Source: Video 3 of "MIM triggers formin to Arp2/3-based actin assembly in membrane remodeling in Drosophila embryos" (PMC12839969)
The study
The authors deplete, overexpress or truncate DMIM, the fly version of the I-BAR domain protein MIM (MTSS1), and examine the plasma membrane, actin and endocytosis in early embryos, when nuclei divide near the surface in a shared cytoplasm.

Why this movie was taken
It is part of the description of where DMIM is found. A living embryo in nuclear cycle 12 carries full-length DMIM fused to mCherry (red, overexpressed with maternal Gal4) and tGPH (green, a GFP-tagged PH domain that binds the lipid PIP3 and marks the plasma membrane). Left panel: DMIM-mCherry, labelled "MIM M3 mCherry"; middle: tGPH; right: merge. Each large square is a grazing (face-on) confocal view; the strips above and to the right appear to be side views through the depth. The printed clock runs from 00:00 to 10:12 (min:sec) over 13 frames, about 51 s apart if evenly spaced. The movie covers interphase to metaphase; no nuclear marker is shown. Scale bar 5 µm.

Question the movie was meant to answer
Where is DMIM-mCherry relative to the plasma membrane marker, and does either distribution change during the nuclear cycle?

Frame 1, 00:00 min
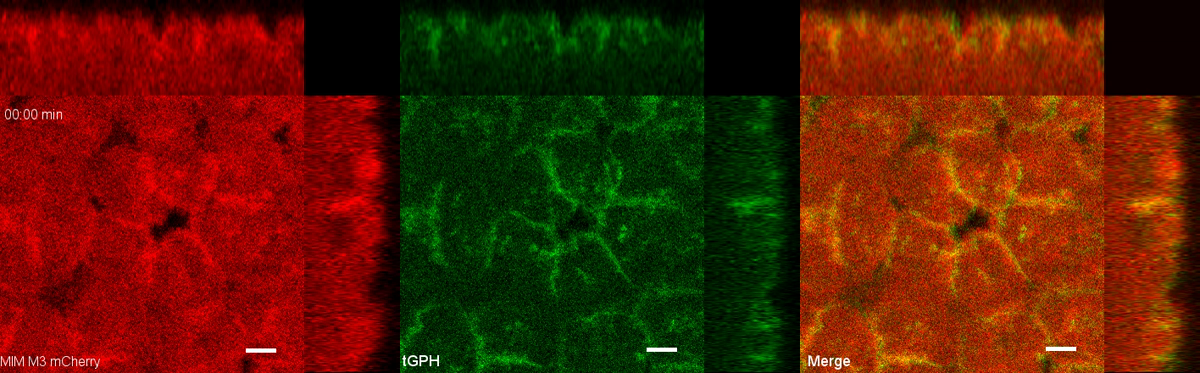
The fly embryo at cycle 12 is a syncytium: its nuclei share one cytoplasm just under the surface. From other work, each nucleus organises an actin-rich cap with microvillus-like folds in interphase, then plasma membrane is drawn in around it as a furrow that deepens toward metaphase, separating neighbouring spindles, and retracts after division. Actin remodelling, exocytosis and endocytosis together set how much membrane is folded or ingressed. I-BAR proteins such as DMIM bind phosphoinositide-rich membrane, favour outward-curving protrusions and can link membrane to actin. The movie asks whether DMIM follows the membrane through this cycle, with tGPH reporting PIP3-containing membrane.

The embryo is now in interphase, judging by the stated span and the incomplete membrane network. tGPH marks short, curved furrow segments that meet between neighbouring domains but rarely enclose one, plus small spots over the caps that may be folds or endocytic structures. DMIM-mCherry fills the cytoplasm, probably partly because it is overexpressed, with modest enrichment along several of the same segments. The gaps empty of both markers are probably extracellular space where the surface dips between caps, since the side views show notches there. Both markers concentrate near the surface, and tGPH extends inward only as short spikes.

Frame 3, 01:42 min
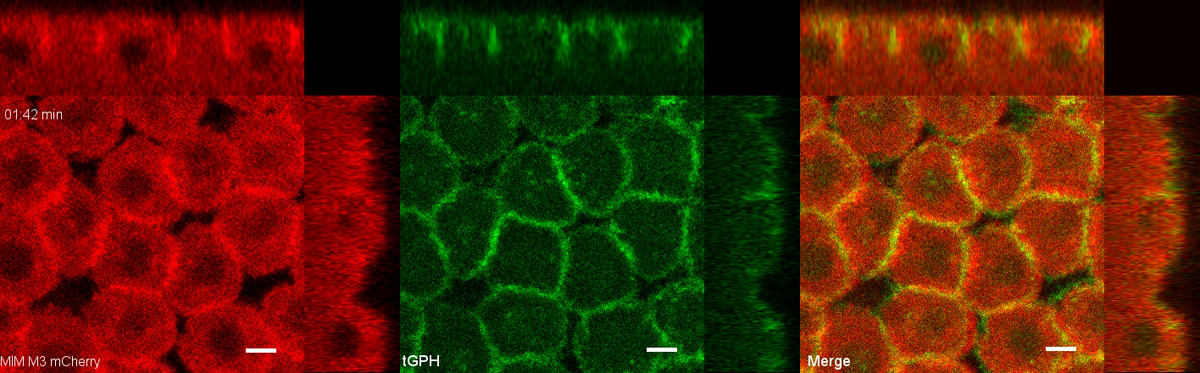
The embryo is closing its furrow network: over 102 s the separate tGPH segments lengthen and join, so most nuclear domains now have a nearly complete membrane border. In the side views the furrows become narrower, better-defined spikes, though only slightly deeper, so organisation has changed more than depth. The tGPH spots over the caps persist at close to their starting density, although individual ones are short-lived: a bright cluster beside one border at 00:51 is gone by 01:42. Folded or endocytic membrane therefore stays on the caps while the borders join, and the network does not visibly form by using it up.

DMIM-mCherry joins the same borders and is brightest where neighbours abut, in a broader band than tGPH. Two apposed membranes would raise either signal there, so this shows co-enrichment, not preference. A round zone depleted of DMIM, probably the nucleus, appears in each domain and in the side views; nuclei growing after the previous division would fit, as would nuclei moving into the section. The extracellular gaps widen at several corners as domains round up.

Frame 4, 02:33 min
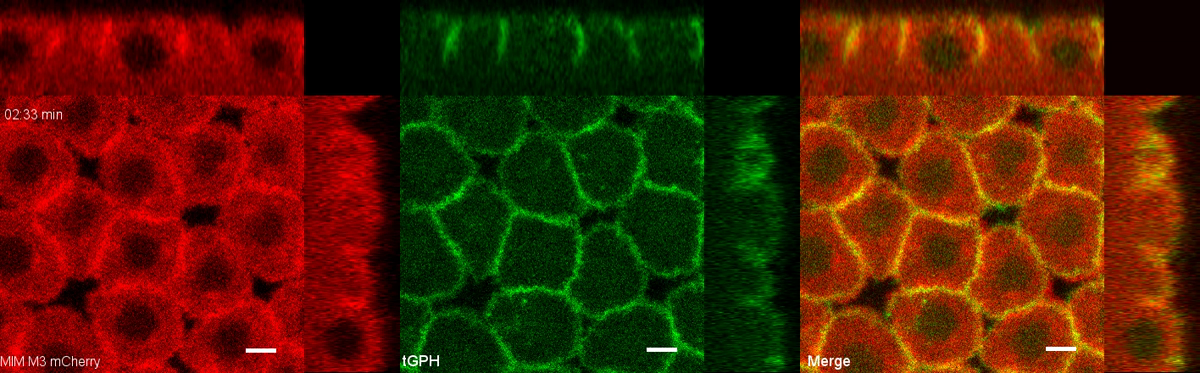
The embryo is turning its furrows from loose folds into thin, closely apposed membrane sheets. In 51 s the tGPH borders become narrower, straighter and almost continuous, and the domains look more polygonal. Several extracellular gaps shrink toward compact corners, so neighbours are pressing together and the earlier widening has reversed. In side view the tGPH spikes are sharper and reach somewhat deeper, consistent with membrane being drawn inward, probably helped by actin remodelling and membrane delivery. The tGPH spots over the caps fall to about half their density in the same step, so cap folds are probably flattening or feeding the furrows.

DMIM-mCherry concentrates further on the borders and furrow spikes: its excess over the neighbouring cytoplasm rises from about 16% to about 32% along borders away from the gaps. DMIM still stands out less than tGPH because of its large soluble pool, but it is accumulating as the sheets form, either by recruitment or because more apposed membrane now lies in the section.

The DMIM-depleted zones are now larger and sharper, including in side view, which favours nuclear growth, although nuclear movement could contribute. tGPH is not similarly depleted there, so the zones probably reflect nuclear exclusion of DMIM. Visible nuclei fit continued interphase.

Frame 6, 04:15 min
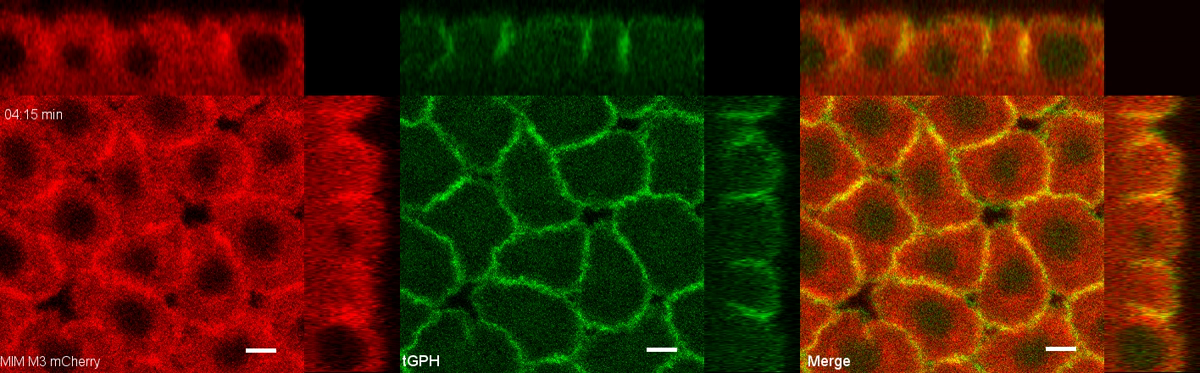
The embryo is sealing its furrow network more than deepening it. Neighbouring domains press together, so most extracellular gaps shrink: one corner gap closes almost completely in two steps, while the largest ones persist in smaller form. In the side view above, tGPH furrows reach about the same depth as before. Cross-cut furrows become clearer in the other side view, but domains shifting through that plane could explain this. The tGPH spots over the caps almost disappear, so the cap membrane has become smoother.

The domains also deform, and one becomes narrow and pointed, with wavy borders, so the earlier straightening was not a lasting trend. Uneven cortical actomyosin tension or moving nuclei could cause this.

DMIM-mCherry follows the furrows unevenly, its level ranging from under 20% to about 50% above the neighbouring cytoplasm along a tGPH border that is continuous, while its average enrichment holds steady. This suggests uneven recruitment, although the high cytoplasmic pool hides weak enrichment. Nuclei still exclude DMIM and show no clear further growth face-on, so their permeability barrier probably remains intact, before metaphase.

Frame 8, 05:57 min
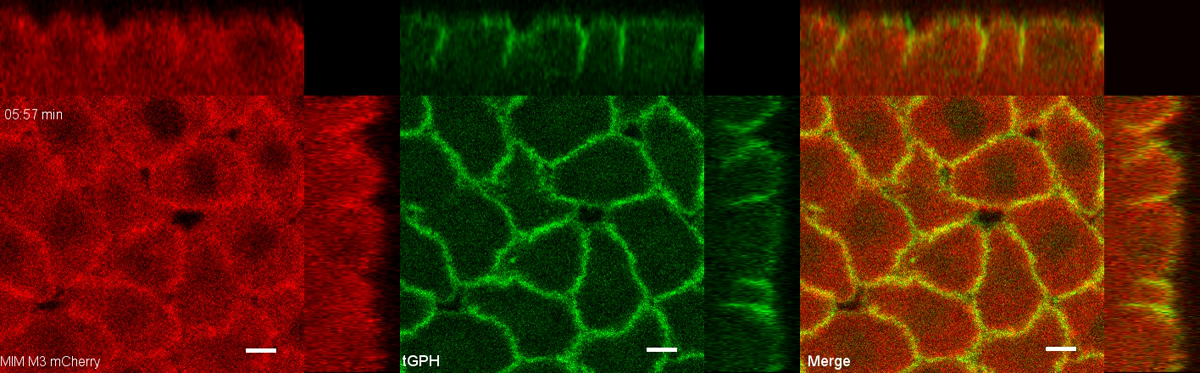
The embryo is entering mitosis: the nuclear barrier becomes leaky, so cytoplasmic DMIM begins to flood in. Nuclei still exclude DMIM at 05:06, holding about 0.4 of the cytoplasmic signal. By 05:57 they hold about 0.7 on average, with filling seen in side view as well, so leaving the section is unlikely. Filling is graded, from about 0.8 in the most advanced nuclei to below 0.5 in the darkest, and the later ones lie toward one side. This fits a mitotic wave crossing the shared cytoplasm, as in other work, where divisions after cycle 8 sweep in from the embryo's poles (PMC3616919). From other work, fly nuclear envelopes open only partially, mainly near the spindle poles, which would be enough to admit protein.

tGPH furrows persist through this step and look more continuous and slightly deeper in side view, as expected while they prepare to separate spindles. DMIM still outlines the borders face-on, only slightly less enriched than before, but in side view its furrow spikes fade while those of tGPH do not, so DMIM is probably starting to leave the furrows as the nuclei open. Its cytoplasmic signal falls about 8% in this one step, faster than the slow decline of the preceding minutes. Entry into the nuclei explains part of this, but perhaps not all of it.

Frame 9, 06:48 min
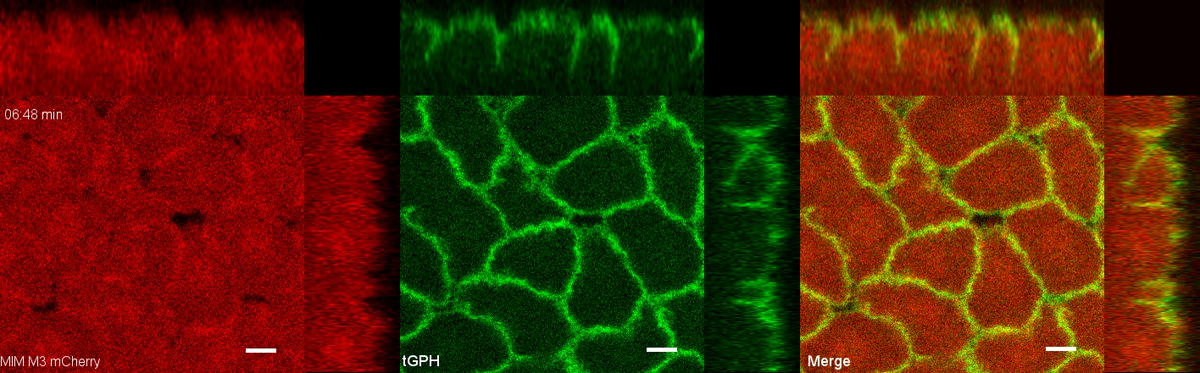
The embryo has completed the step that lets DMIM into its nuclei, and DMIM is now almost evenly spread while the furrows remain. Former nuclear areas, partly filled at 05:57, are now as bright as the cytoplasm or slightly brighter. Even the darkest have filled, so the lag across the field is under two minutes, fitting a fast mitotic wave.

DMIM enrichment along the borders fades, from about 27% to 16% above the neighbouring cytoplasm, while tGPH outlines the same borders continuously and its furrow spikes are at least as deep. The membrane is therefore still there, and DMIM and tGPH are diverging. tGPH also strengthens, both on the borders and along the cap surface in side view, so membrane or PIP3 is increasing where DMIM is being lost. Cytoplasmic DMIM stays roughly as bright as before, so bleaching alone explains this poorly. DMIM probably comes off the membrane as mitosis begins, perhaps through mitotic phosphorylation or changed actin, but the abundant soluble pool could hide a small bound fraction. Persistent extracellular gaps, still dark, show that DMIM remains detectable as a cytoplasmic protein.

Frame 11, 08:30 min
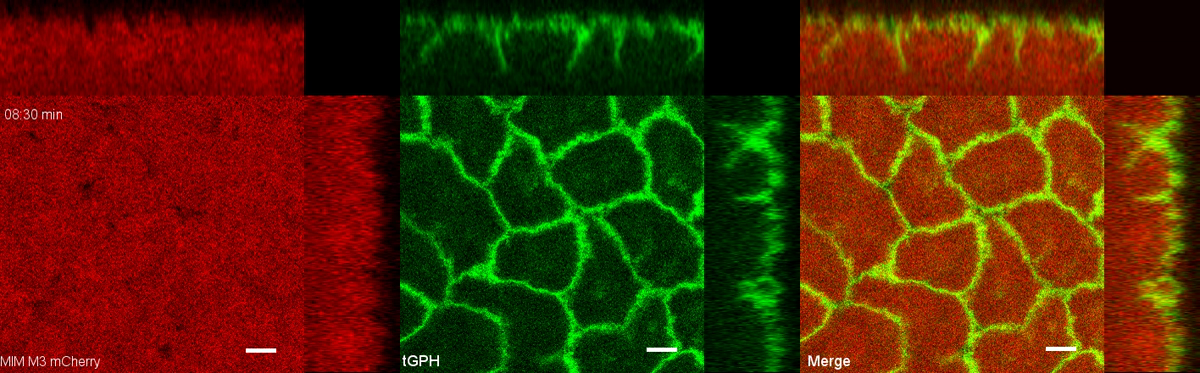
The embryo is holding its furrows through mitosis, probably near metaphase, with almost no DMIM left on them. DMIM enrichment along the borders falls to about 9% at 07:39 and 5% at 08:30, close to the limit where slight leakage of the bright tGPH signal could account for it, while tGPH borders become brighter and thicker. Cytoplasmic DMIM does not dim and even rises slightly, which supports release into the soluble pool, though a small bound fraction could remain. tGPH also brightens along the cap surface in side view, where its excess over deep cytoplasm is about half as high again by 07:39, before easing slightly. Stronger tGPH could mean more PIP3, or more membrane packed or tilted within the section.

Neighbouring domains press together: the largest extracellular gap narrows to a slit, then to a small junction, while side-view surface notches become shallower. Swelling, flattening caps could do this. Furrow depth barely changes, so deepening has probably plateaued. Faint tGPH patches appear inside a few domains, perhaps cap folds or endocytic membrane. A section nearer the surface could also reveal them, but would not readily explain the gaps closing.

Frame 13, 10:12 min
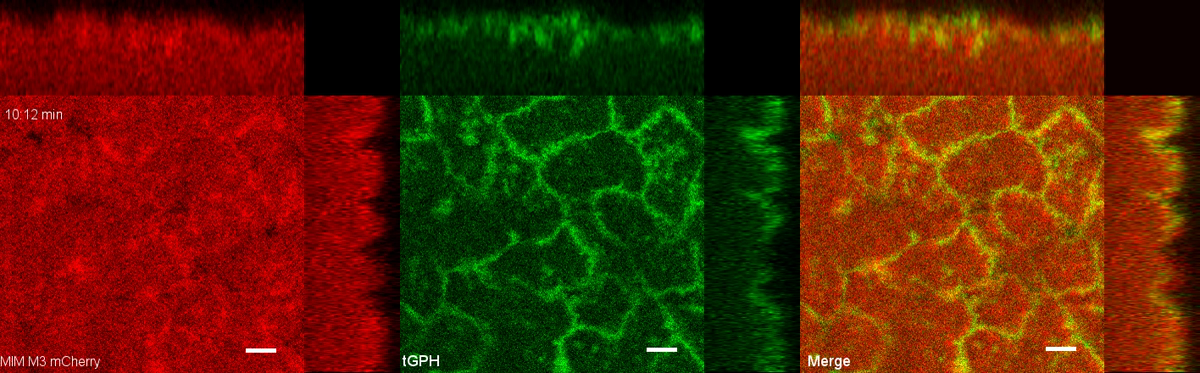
The embryo is dismantling its furrows, probably as mitosis passes metaphase, though without a nuclear marker the stage is inferred. At 09:21 the network is still nearly complete, but its borders are somewhat thinner and dimmer and some side-view spikes have begun to shorten. By 10:12 many borders are broken or blurred and the deep tGPH spikes have shrunk to short stubs in both side views, so a shift of focus alone cannot explain the loss. tGPH patches over the caps begin earlier than this collapse: they are nearly three times as dense at 09:21 as at 08:30, and denser again at 10:12. Membrane is therefore probably being folded or internalised over the caps before most furrow membrane returns, although furrow membrane may add to the later rise, and the sunken, uneven surface also makes the section cut different depths.

DMIM-mCherry becomes faintly patchy again by 10:12, its border enrichment rising from about 5% to 10%, and some brighter patches overlap tGPH at borders and near the surface. DMIM is probably starting to rebind membrane or cortical actin as mitotic inhibition eases, which would make its release reversible. The signal is weak, and thicker cytoplasm in places could contribute.

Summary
In this syncytial embryo, furrows drawn in from the shared plasma membrane separate neighbouring nuclei, while DMIM exchanges between a large cytoplasmic pool and the membrane. At 00:00 tGPH marks only short furrow segments. By 02:33 these have joined into nearly complete borders with sharper inward spikes, DMIM enrichment along them has risen from about 20% to 30% above cytoplasm, and nuclei exclude DMIM. From 02:33 to 05:06 neighbours press together, gaps shrink and tGPH spots on the caps vanish, with little deepening. Between 05:06 and 06:48 DMIM fills the nuclei, those toward one side later, which marks mitotic entry as the nuclear barrier leaks. DMIM enrichment along the borders is only slightly reduced at 05:57, when nuclei are partly filled, then falls to about 16% at 06:48, 9% at 07:39 and 5% at 08:30. tGPH furrows meanwhile keep similar or slightly greater depth, and tGPH brightens on borders and cap surfaces. tGPH patches multiply over the caps from 09:21. By 10:12 the furrows break up and shorten, and DMIM becomes faintly patchy again. Mitotic regulation probably releases DMIM from membrane, but the movie shows timing, not mechanism.

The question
The movie answers this well for interphase and fairly well for the change at mitosis. In interphase DMIM-mCherry lies along the tGPH furrows in a broader, uneven band, over a high cytoplasmic background (02:33 face-on and in side view). Both distributions change. tGPH goes from fragments (00:00) to a continuous network (02:33 to 09:21), strongest near 08:30, then breaks up (10:12). DMIM joins that network but loses most of its enrichment after nuclei begin to fill (05:57 to 07:39) while tGPH stays. Overexpression could hide a small bound fraction or alter localisation, and metaphase is inferred without a nuclear marker. Return of DMIM at 10:12 is weak here, but the study's movie of DMIM-mCherry in dmim mutant embryos shows the same loss after nuclear filling and clearer border segments returning at its end.

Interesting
1. DMIM leaves the furrows within about two minutes of nuclear filling. In the study's other movies the I-BAR domain alone stays on borders through mitosis and a version with the I-BAR and central domain partly stays, so the I-BAR domain can hold membrane then and release probably acts through the rest of the protein, perhaps by mitotic phosphorylation. Dynamin also leaves these furrows at metaphase (PMC4359736). Timing is fairly certain, cause is not. Test: image endogenously tagged DMIM with a histone marker, measure its turnover by FRAP, and mutate candidate phosphorylation sites outside the I-BAR domain.

2. Furrows keep their depth from 06:48 to 08:30 while DMIM enrichment drops from 16% to 5%. DMIM may help build or remodel furrows but be dispensable for holding them. Confidence is moderate for the observation, low for the role, since residual DMIM could suffice. Test: acute, stage-specific DMIM removal, measuring furrow depth.

3. tGPH patches multiply over the caps at 09:21, before the borders collapse at 10:12. The study's control tGPH movie also shows cap patches while furrows are still deep, so they are probably a normal late-mitotic feature and not simply returning furrow membrane. They may be surface folds, endocytic membrane or local PIP3. Confidence is moderate for the order, low for the identity. Test: a PIP3-independent membrane marker, an extracellular dye pulse, and temperature-sensitive dynamin (shibire) embryos.

